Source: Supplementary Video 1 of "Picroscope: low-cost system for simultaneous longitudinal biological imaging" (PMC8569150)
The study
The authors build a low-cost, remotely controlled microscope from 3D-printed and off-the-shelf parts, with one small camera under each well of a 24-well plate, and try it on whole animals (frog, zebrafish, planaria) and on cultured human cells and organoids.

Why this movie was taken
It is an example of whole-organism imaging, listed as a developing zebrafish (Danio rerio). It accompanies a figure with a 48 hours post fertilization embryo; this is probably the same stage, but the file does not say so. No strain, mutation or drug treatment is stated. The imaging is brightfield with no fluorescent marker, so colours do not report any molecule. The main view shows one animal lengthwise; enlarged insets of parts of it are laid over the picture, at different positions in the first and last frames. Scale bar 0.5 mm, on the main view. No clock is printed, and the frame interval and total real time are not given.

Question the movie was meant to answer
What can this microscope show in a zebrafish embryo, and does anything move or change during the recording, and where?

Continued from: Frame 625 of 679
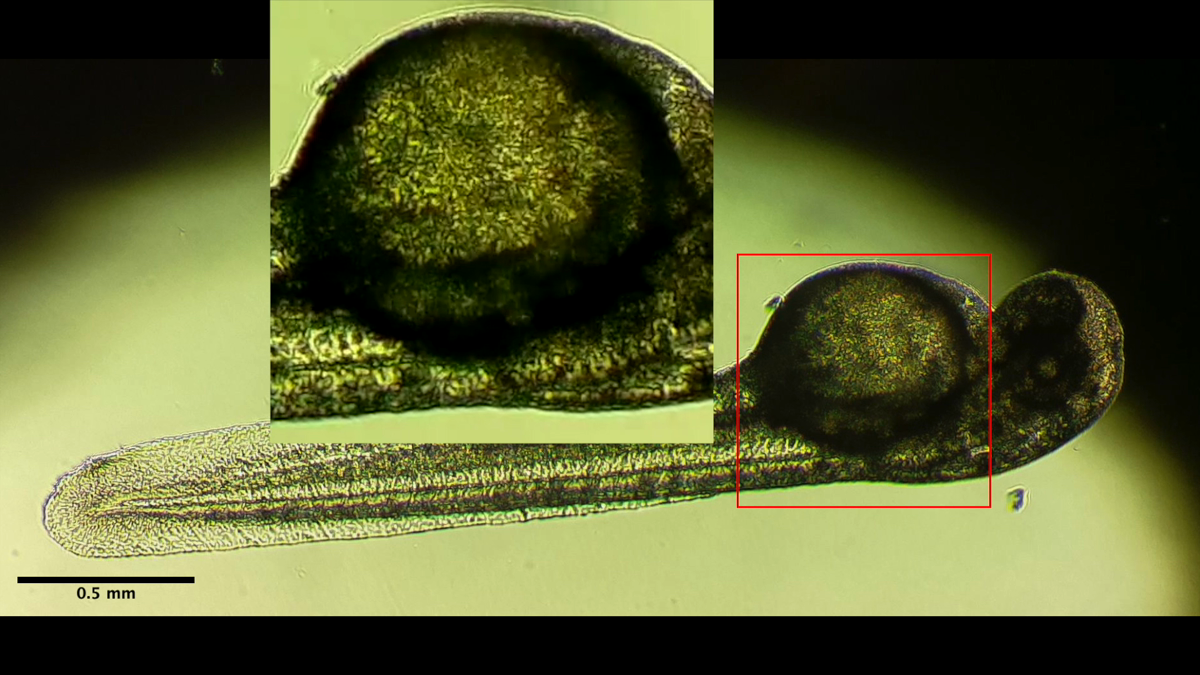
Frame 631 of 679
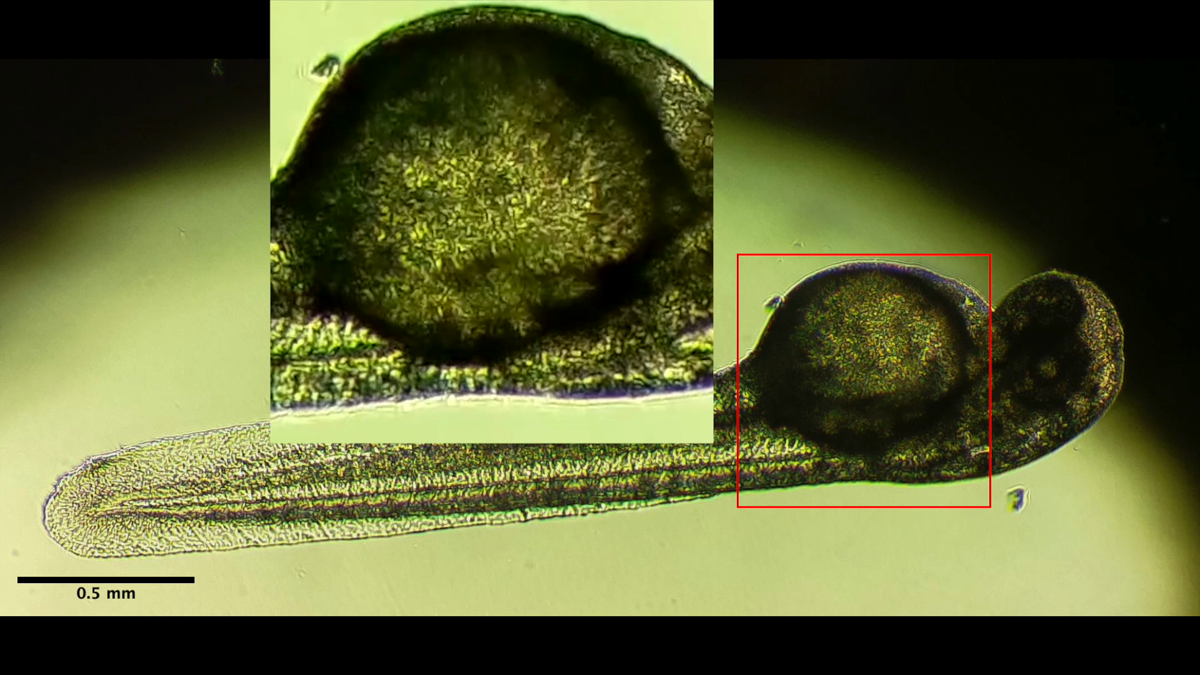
The yolk neither refills nor contracts here; its outer curve keeps its size while the way light crosses it resets. Within two frames the bright centre extends toward the back, the dark band largely clears and the paler strip toward the head brightens. The yolk then dims slowly, and a faint band re-forms where it lay before. Debris outside the embryo sharpens from fringed outlines to a compact dark fleck in the same step, and moves about as little as the body margin. No yolk process could alter that debris.

This reset comes 54 frames after the last and brings back exactly the same frames, so the clip has simply started a third time. The band's return adds no independent evidence for a fixed structure. The dark wedge at the yolk's back edge nearer the head outlasts the clearing again, as the same frames must, so overlapping tissue remains plausible there without gaining support.

The interval is shorter than one heartbeat and is interrupted by the restart, so the rhythm seen beside the yolk before it cannot be judged here.

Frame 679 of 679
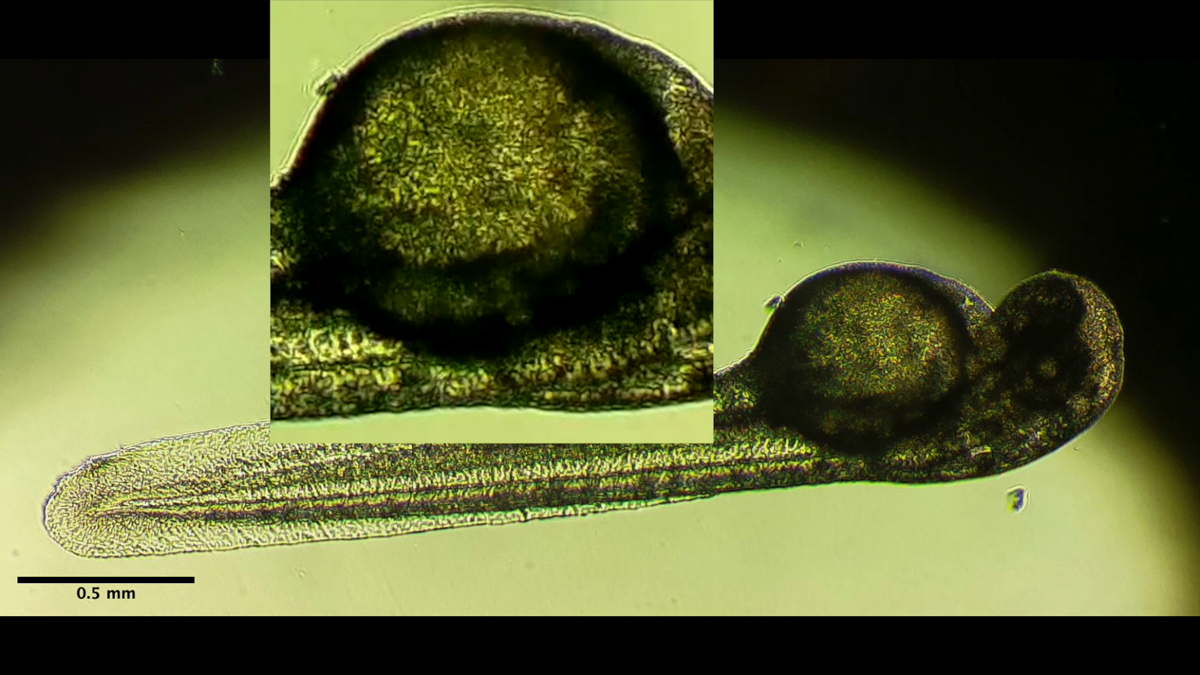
The heart region between yolk and head beats through this last pass, its pattern recurring near frames 642, 654, 668 and 679. As the pass is again the same footage, it repeats the same few beats rather than extending the record.

The yolk neither shrinks nor contracts; its outer curve keeps its size to the end. The bright centre retreats toward the belly and the dark band before the trunk-side strip re-forms, mostly within the first 15 to 25 frames and then slowly. Debris beside the yolk blurs into fringes over the same frames, so this is a focus or lighting change. Other embryos take days to use up their yolk, so a short recording could not be expected to show it anyway.

Overall, the movie resolves the fin fold, muscle, notochord and yolk, and shows a living embryo: blood streams through the tail and trunk vessels and the heart beats. No swimming is seen. A rhythm this close to the beat of other embryos suggests short live clips with the focus changing during them, so the embryo's stillness covers probably only a few seconds of real time.

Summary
A late-stage zebrafish embryo, about 3 mm long and still provisioned by a yolk ball about 0.6 mm long, is alive with a working circulation. Its heart beats between yolk and head, and blood streams along the trunk and through a caudal artery and vein that join in a hairpin roughly 0.35 to 0.4 mm short of the fin tip. The notochord should stiffen the axis, flanking muscle bend it and the fin fold add thrust, while the yolk syncytial layer, in other work, exports nutrients into the blood.

The movie enlarges the tail (frames 1 to 231), hind trunk (233 to 517) and yolk (519 to 679); no real time is given. Each region is a short clip shown about three times: 82 frames for the tail, about 95 for the trunk and 54 for the yolk, restarting near frames 63, 145, 329, 423, 573 and 627. Within each clip, tissue, body margin and outside debris or water change together as focus and lighting drift. The main view is a still. No swimming, growth or yolk use was seen.

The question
The microscope resolves body plan and tissue layers: fin fold and notochord taper (frames 1 and 145), yolk extension, notochord and muscle bands (233 and 329), and yolk with its bordering tissue (519). It also records physiology. In the tail and trunk, texture along the vessel tracks changes three to four times more than in muscle from step to step (compare 59 with 61, or 233 with 235), as moving blood cells would cause. Cells are too dense to follow singly, so direction and speed were not measured.

In the pericardial region the pattern recurs about every 12 to 13 frames (near 534, 546, 560 and 571), a rhythm that muscle and body margin lack. Other embryos at 52 hours beat about 125 times a minute [PMC2664803], so the clips probably run near real time and last a few seconds each. Chambers could not be told apart. Trunk and tail muscle made no visible contraction, but only over those few seconds. Replays add no new time.

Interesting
First, two compact dark spots lie beside the trunk vessels, between yolk extension and notochord (frame 329), and do not flicker with the blood, while the rest of the trunk shows few distinct pigment cells. In other embryos near 48 hours, melanophores are usually obvious. Sparse pigment could mean a younger embryo, a pigment mutant or a melanin inhibitor, or poor contrast could hide it. Confidence is low; staging records and incident-light imaging would test this.

Second, the fin fold looks coarsely ridged and has a persistent ruffle near its tip (frames 1 and 145). This could reflect collagen-rich actinotrichia, wrinkled or stressed skin, or image sharpening. I am moderately confident in the ruffle, less so in the ridges; collagen and membrane labels with confocal imaging could distinguish them.

Third, the yolk and its dim trunk-side strip flicker strongly but without the heart's rhythm (frames 527 to 571). Blood crossing the yolk surface in the common cardinal veins, or light scattered through dense yolk, could cause this. Confidence is low; a blood-cell reporter would tell them apart. The dark band beside the strip remains unidentified.

